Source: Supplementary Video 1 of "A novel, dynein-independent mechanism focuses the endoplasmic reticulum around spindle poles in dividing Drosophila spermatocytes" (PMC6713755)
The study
The authors film living Drosophila spermatocytes in whole testes dissected from third-instar larvae, going through the first meiotic division, and use RNAi against microtubule motors to ask what controls where the endoplasmic reticulum (ER) lies in dividing cells.

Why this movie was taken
It is the control cell (no motor knockdown), for comparison with dynein heavy chain (Dhc64C) RNAi cells. Three panels side by side: left, GFP-tubulin (microtubules) in grey; middle, RFP-KDEL (a marker targeted to the ER lumen) in grey; right, merge with GFP-tubulin green and RFP-KDEL red. At the start the centrosomes are at the upper cortex of the cell. Scanning confocal, 40x objective; stacks of 15-20 planes 1 µm apart were taken, and how the displayed view was made from them is not stated. One frame every 2 min; the printed clock gives minutes relative to nuclear envelope breakdown (NEB), scored as the first time GFP-tubulin signal clearly rises in the nucleus, and runs from -34 to 48 min. Scale bar 5 µm. Parts of neighbouring cells are also in view.

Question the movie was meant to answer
How are the ER and the microtubules arranged in a control spermatocyte, and does their arrangement change over the period filmed?

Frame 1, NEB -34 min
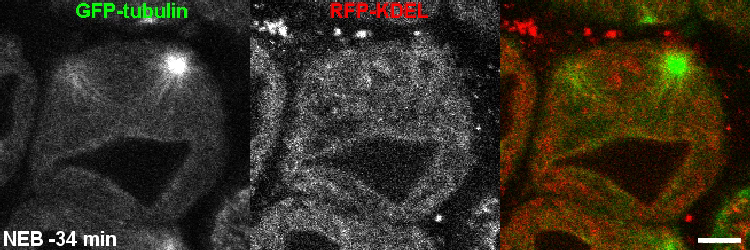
This primary spermatocyte is in late prophase of meiosis I, with its nucleus still closed and its ER not yet gathered around the centrosomes. In this cell type, centrosomes are known to begin at the plasma membrane, where their centrioles dock, then move inward to the nucleus and toward opposite sides of it. Their microtubule asters later build the spindle. The ER is one continuous membrane network that includes the nuclear envelope. Because it cannot be made from scratch, it must be shared between daughters, and in many dividing cells it collects around spindle and poles. Motors such as dynein, which walks toward microtubule minus ends at centrosomes, could pull it there; this control gives the baseline for testing that.

Two asters already sit about 12 µm apart at the cortex, sending microtubules inward. One is much brighter, perhaps because the other lies partly out of the displayed plane. The dark, angular region deeper in the cell is probably the nucleus, apparently deformed by its surroundings; it excludes both tubulin and RFP-KDEL, as an intact envelope would. RFP-KDEL fills the cytoplasm as a grainy, fairly even network with a few small clumps between the asters, and shows no clear enrichment at either one. So strong microtubule nucleation alone has not yet concentrated ER there.

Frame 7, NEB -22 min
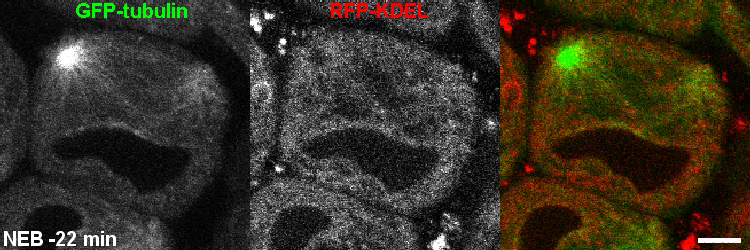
The two centrosomes are moving apart while still at the cortex: their asters were about 12 µm apart and are now roughly 15 µm, and neither has left the plasma membrane for the nucleus. In other cells, such separation is driven by motors such as kinesin-5 and cortical or nuclear dynein; this movie cannot say which acts here. The asters traded brightness between -34 and -32 min, both shone strongly from -30 to -26, and the second then dimmed again, which supports the earlier guess that the dimmer one lies partly out of the displayed plane.

Aster microtubules reach deep toward the nucleus, whose near face still carries a thin line of tubulin and RFP-KDEL. The nucleus has changed from angular to curved and lobed but still excludes tubulin, so its envelope remains closed.

RFP-KDEL is at most about a fifth brighter beside the asters than elsewhere along the cortex, so there is no strong build-up. ER has become patchier in the deep cytoplasm between asters and nucleus. The ER-poor patches there hold about a third less tubulin than the ER-rich ones, so crowding by microtubules is an unlikely cause; another organelle, perhaps mitochondria, may exclude both.

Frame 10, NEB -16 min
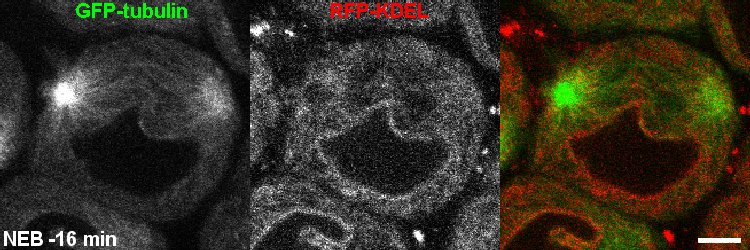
The asters are taking up opposite sides of the cell, and the nucleus is changing shape between them. The centrosomes have slid down the cortex in 2-min steps and are now about 18 µm apart, up from roughly 15 µm, on either flank of the nucleus's near side. The second aster has become bright again, and microtubules from both sweep across the cytoplasm between them.

By -18 min the nucleus had formed a peak pointing between the asters, with a hollow facing each one, and the peak persists. Aster microtubules may be pushing on the envelope or pulling it through motors; the images cannot separate these. Tubulin remains excluded, so the envelope is still closed.

RFP-KDEL now outlines almost the whole nucleus, probably nuclear envelope and adjoining ER, though a shift in focal plane could contribute. The ER-poor zones beside the peak are clearer, and they still hold about a third less tubulin than ER-rich cytoplasm nearby. Where microtubules are denser there is more ER, as expected if the two associate. Neither aster has yet gathered obvious ER. The cell also looks rounder, as cells often do before division.

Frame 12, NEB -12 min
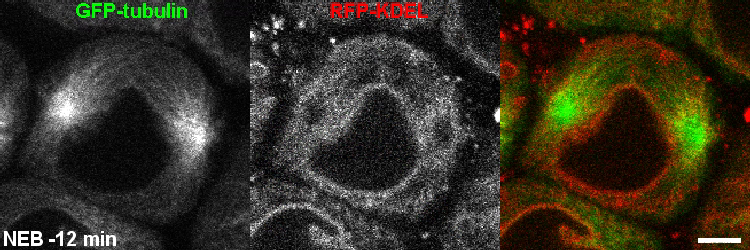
The centrosomes are settling on opposite flanks of the nucleus, and the ER is beginning to collect on those same flanks. The second aster has moved furthest, sliding down the cell's side, while the first moved less and now seems slightly inside the cortex. Their spacing fell from about 18 to 16 µm, so they are no longer simply spreading apart; inward movement probably contributes, though a changed focal plane could too.

The nuclear peak has broadened between them. The hollow facing the second aster was still present at -14 min and is gone by -12, leaving a rounded triangle. The envelope thus yields within minutes, plausibly as aster forces shift. Tubulin is still excluded, so it remains closed.

RFP-KDEL forms a nearly continuous nuclear rim. At -16 min the perinuclear ER facing the asters was about as bright as that in the cytoplasm between them; it is about 1.4 times as bright at -14 and 1.7 to 1.9 times at -12. The ER is therefore starting to gather while the centrosomes are still roughly 4 µm from the nucleus and its envelope is closed. Small ER-poor spots coincide with both aster centres, where dense microtubules and pericentriolar material probably exclude membrane.

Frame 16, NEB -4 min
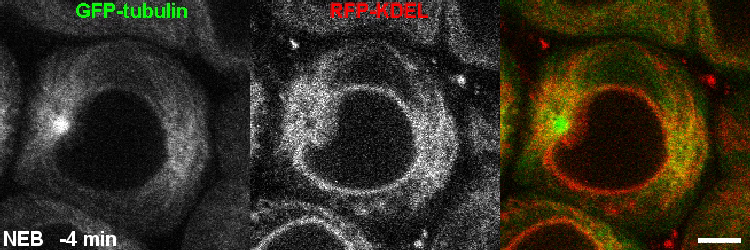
The ER is now strongly taking on the two-sided arrangement of the asters as the first centrosome reaches the nucleus. That centrosome left the cortical side of the cytoplasm by -10 min and sat almost against the envelope by -8, where it has stayed, nested in a notch while the rest of the nucleus rounds up. Dynein on the envelope draws centrosomes inward in other cells and may do so here. Diffuse RFP-KDEL in the notch is probably envelope seen obliquely or ER caught between aster and nucleus.

RFP-KDEL goes on brightening on both flanks and thins in the cytoplasm capping the nucleus between them: flank ER is about twice as bright as this cap at -10 and four times at -4, with the cap itself losing nearly half its signal. Loss there and gain at the flanks fit ER being drawn from one to the other. Microtubules are densest on the same flanks, so the ER may be moving along them or held by them, though a changed plane could contribute. The second aster has lost its bright focus, probably by leaving the displayed plane, since its flank stays rich in tubulin. The nucleus still excludes tubulin.

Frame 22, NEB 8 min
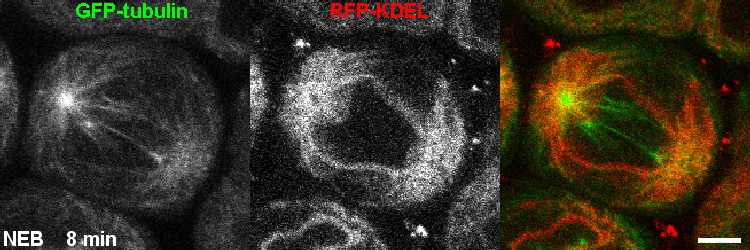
The nucleus has become permeable and a spindle is forming inside it, while its membrane boundary remains. From 0 to 4 min, faint GFP-tubulin fills the nucleus as a haze, fitting entry of soluble tubulin. By 2 min the round envelope has flattened between the asters, and it then becomes angular and smaller in this plane, probably because leakage removes the pressure that held it round. The first microtubules inside appear at 6 min, and by 8 min bundles cross much of the space and end in foci just inside the envelope, about 4 µm from the first centrosome on that side. In these cells, microtubules inside the nucleus are known to appear a few minutes after breakdown, mainly in foci close to the centrosomes, most of them growing from neither centrosomes nor kinetochores and soon focusing into intranuclear spindle poles [PMC5957430]. The foci here are probably such poles forming.

RFP-KDEL still forms a nearly continuous rim, so "breakdown" here means lost permeability control, not membrane dispersal; Drosophila spermatocytes keep this envelope, opening it near the spindle poles [PMC8870657]. The ER has now gathered into broad caps at both poles, radially streaked around the first aster, and the cytoplasm between them is ER-poor. This supports ER being moved or held along astral microtubules, though it does not identify the motor.

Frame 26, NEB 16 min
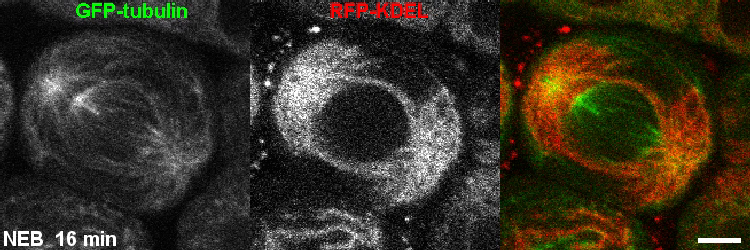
The cell is now probably in prometaphase to metaphase I, with a bipolar spindle growing inside its membrane envelope and the ER held at the poles. Inside the envelope, a thick microtubule bundle at 10 min gives way to several bundles by 12 min. By 16 min the in-plane bundles look shorter and fan in from both ends, so fibres may have remodelled or left the plane. The inner focus stays 3 to 4 µm from the first centrosome throughout, so it is a lasting structure, most likely the intranuclear spindle pole, which in these cells sits beneath the separate, cytoplasmic pole made by the centrosome [PMC5957430]. Chromosomes are unlabelled, so their alignment cannot be judged.

The envelope changes from angular to a smooth oval, so lost pressure alone does not explain its earlier shape; spindle and astral forces probably contribute.

RFP-KDEL packs more evenly into both polar caps, while a thin rim spans the ER-poor equatorial cytoplasm. From metaphase this rim is known to include layered, ER-derived parafusorial membranes as well as the envelope [PMC8870657]. Microtubules still arch through the equatorial cytoplasm and along the cortex, so their presence alone does not dictate where ER accumulates. Polarity or minus-end-directed transport could explain the polar bias; so could crowding by mitochondria, which line up along spindle microtubules outside these membranes [PMC8870657] and are unlabelled here.

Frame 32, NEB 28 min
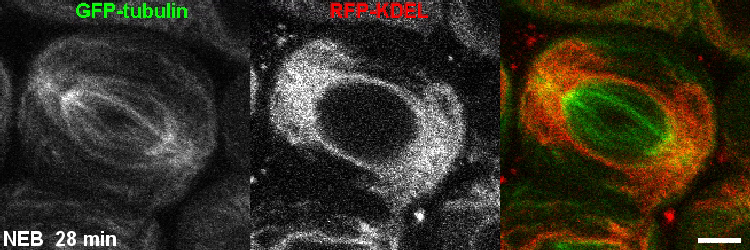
The spermatocyte has organised its microtubules into a clear bipolar spindle, probably metaphase I, and is now lengthening it inside the membrane envelope. By 20 min, curved bundles span the envelope and converge at both ends. These inner foci go from roughly 10 µm apart to 11-12 µm by 20-26 min and nearly 13 µm at 28, while the envelope stretches into an oval along the same axis. Microtubule sliding or growth could drive this, though spindle tilt could contribute. The inner foci therefore act as spindle ends, with the first centrosome still outside, now about 3 µm away. Dark gaps between bundles may hold unlabelled chromosomes, so early anaphase cannot be excluded, but no furrow has formed.

RFP-KDEL stays in both polar caps, linked by a continuous equatorial rim. The ER partition thus holds for these 12 min while the spindle remodels, as expected if astral microtubules maintain it. The first aster dims after 24 min, without visible ER loss; a plane shift could explain this.

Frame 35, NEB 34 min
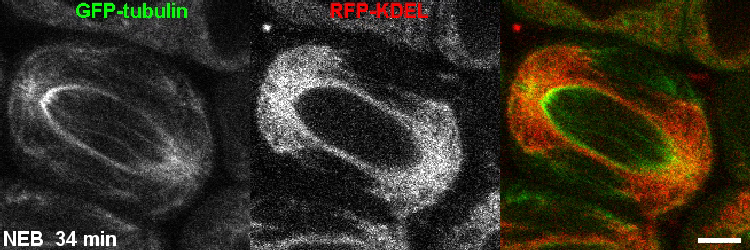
The spermatocyte has probably entered anaphase I, elongating its spindle inside an envelope that stretches with it. Little lengthens by 30 min, but by 34 min the enclosed space has gone from about 13 to 16 µm long and become clearly narrower. Thick bundles still converge on the first pole at 30 min; by 32 min few remain in the interior, and microtubules mostly line the envelope from pole to pole. This would fit kinetochore fibres shortening as chromosomes move poleward while outer microtubules slide or grow, but the chromosomes are unlabelled, and a plane shift could also remove bundles. No furrow has formed.

RFP-KDEL still fills both polar caps and an unbroken equatorial rim, so the ER partition survives spindle remodelling and the envelope deforms without visibly rupturing. The caps move apart with the spindle ends, which would deliver ER to each future daughter. The first aster briefly regains its bright focus at 30 min, supporting a plane shift rather than lost microtubules as the cause of its earlier dimming.

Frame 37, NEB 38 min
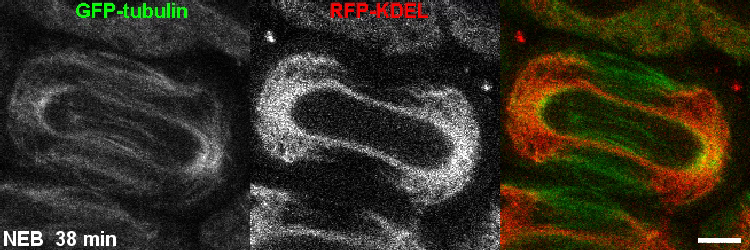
The spermatocyte is now well into probable anaphase, driving its poles apart and starting to rebuild its midzone microtubules. The enclosed space lengthens steadily, from about 16 to 18 and then nearly 20 µm, while its middle narrows into a slight waist. The cell lengthens less, so the second spindle end approaches the cortex and its ER cap thins from roughly 4.5 to 3 µm. Sliding of antiparallel microtubules or cortical pulling could power this.

By 38 min, GFP-tubulin lines both envelope ends as crescents, and new longitudinal bundles lie in the middle of the interior. Bundles in the equatorial cytoplasm outside the envelope also become clearer. Fly spermatocytes are known to form interior and peripheral central spindles, the latter helping to position the furrow; these are probably their precursors. The flanks have flattened, but no definite furrow has formed.

RFP-KDEL still fills both caps, joined by a thin, unbroken rim. The equatorial microtubules remain ER-poor, again showing that microtubule density alone does not place ER.

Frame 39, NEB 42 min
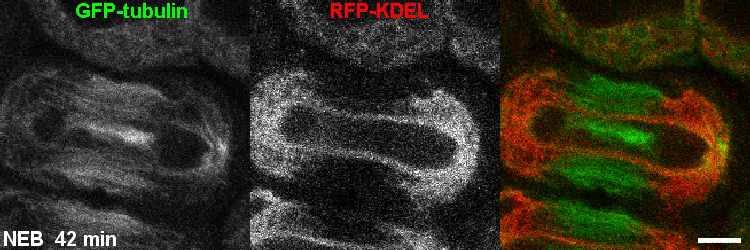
The spermatocyte is now probably in late anaphase, gathering its midzone microtubules into a central spindle in two compartments. Inside the envelope, the scattered longitudinal bundles become a broad band at 40 min and a compact, bright one about 8 µm long by 42. The peripheral bundles outside it thicken in parallel, bearing out the earlier reading of precursors. In other cells, kinesins and the crosslinker PRC1 (Fascetto/Feo in flies) bundle overlapping microtubules this way, readying the midzone to direct the furrow. Rounded, tubulin-poor pockets at both ends of the envelope probably hold the separated, unlabelled chromosomes.

The enclosed space lengthens only from about 20 to 21 µm while its waist narrows, so elongation is slowing as bundling proceeds. The equatorial edges look slightly uneven, but a furrow is not yet certain.

RFP-KDEL stays in both caps, joined by a thin rim, and remains scarce among the peripheral bundles. The first pole's tubulin crescent fades and its envelope edge blurs, perhaps from a plane shift, without visible ER dispersal.

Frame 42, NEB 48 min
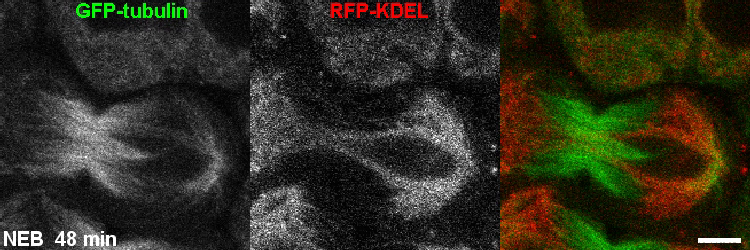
The spermatocyte is now in cytokinesis, pinching between its two ER-rich ends while microtubules gather at the furrow. The equatorial cortex first indents clearly at 44 min, and the cell's width there falls from about 13 to 11, then 8 to 9, and about 7 µm by 48. Peripheral bundles bend inward with the cortex and converge on the interior bundles as an hourglass; in these cells the two populations are known to coalesce as the furrow ingresses [PMC8870657]. An actomyosin ring, unlabelled here, probably drives this, guided by the peripheral microtubules and central spindle.

The envelope's waist collapses too: by 46 min its two RFP-KDEL edges nearly meet at the furrow, leaving a teardrop-shaped pocket, probably holding chromosomes, in the second daughter. The matching pocket in the first daughter fades, probably out of plane. Furrow and bundles may be squeezing the envelope, but its separation is not yet visible.

RFP-KDEL remains mostly in the two daughters, with only thin strands through the furrow. The polar partition set up before and around NEB has therefore persisted, giving each daughter a share of ER. Full separation is not expected even later, because Drosophila spermatocytes do not complete abscission but stay joined by ring canals [PMC8870657].

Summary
This spermatocyte reorganised its microtubules and ER together, dividing its ER as a connected membrane system. From -34 to -16 min, its cortical asters separated from about 12 to 18 µm while ER stayed spread through the cytoplasm. From -14 to -12 min ER began to collect on the two flanks of the nucleus facing the asters. It was about twice as bright there as in the cytoplasm between them at -10 and more than four times at NEB; the first centrosome reached the nucleus by -8. Tubulin entered the nucleus around 0 min, but the membrane boundary persisted. A spindle grew inside it, with ER caps at both poles and a thin rim between them.

The spindle was clearly bipolar by 20 min and, in probable anaphase, the enclosed space lengthened from about 13 to 21 µm between 30 and 42 min. Interior and peripheral midzone bundles then formed, and a furrow indented from 44 min. By 48 min the ER lay mostly in the two forming daughters, with thin strands between. Astral microtubules probably move or hold ER at the poles; motors and chromosomes are unlabelled.

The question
The movie answers this clearly for one control cell: the arrangement changes. At -34 min the asters are cortical and ER is fairly even. At -12 min the asters flank the nucleus, ER outlines it and has begun gathering on the same flanks. At 16 and 34 min ER fills both polar caps around a membrane-enclosed spindle and is scarce in the equatorial cytoplasm, although microtubules run there. At 48 min microtubules concentrate at the furrow while ER stays mainly on either side. The movie only partly tells us how ER and microtubules are linked, because their shared polar arrangement is correlation. Other work supports a causal link: spermatocytes lacking functional centrosomes (asl mutants) fail to recruit ER to the poles [PMC4554919]. In the companion Dhc64C RNAi movie ER still moves toward an aster, so dynein does not look essential for gathering, although the knockdown may be incomplete. Uncertain optical planes limit intensity comparisons.

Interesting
First, strong asters coexisted with dispersed ER for about 20 min, and polar gathering then began at least 12 min before tubulin entered the nucleus. A cell-cycle switch may license ER attachment or transport: in fly embryos, cyclin A is enough to start polar ER gathering [PMC4331435]. Centrosome position could matter instead, but in the companion Dhc64C RNAi cell ER moves toward an aster that stays cortical, which argues against a need to reach the nucleus. I am fairly sure of the order, unsure of the cause. Timed Cdk1 inhibition, with whole-volume ER measurements, would test it.

Second, spindle fibres converged on an inner focus about 3–4 µm from the first centrosome. It matches the intranuclear spindle poles known in these cells, which form beneath the centrosomes' own cytoplasmic poles [PMC5957430]. The spindle thus has a pole inside the envelope and another outside. I am fairly sure of this; how the two stay aligned through the retained membrane is unclear. Centriole, kinetochore and envelope markers with laser ablation of one centrosome could resolve it.

Third, the closed nucleus formed a peak between hollows facing the asters (-18 to -14 min), then rounded by -4. Asters may push or pull the envelope. I am moderately sure, since tilt could contribute. Volume imaging with laser ablation of one aster, or acute microtubule depolymerisation, would test this.

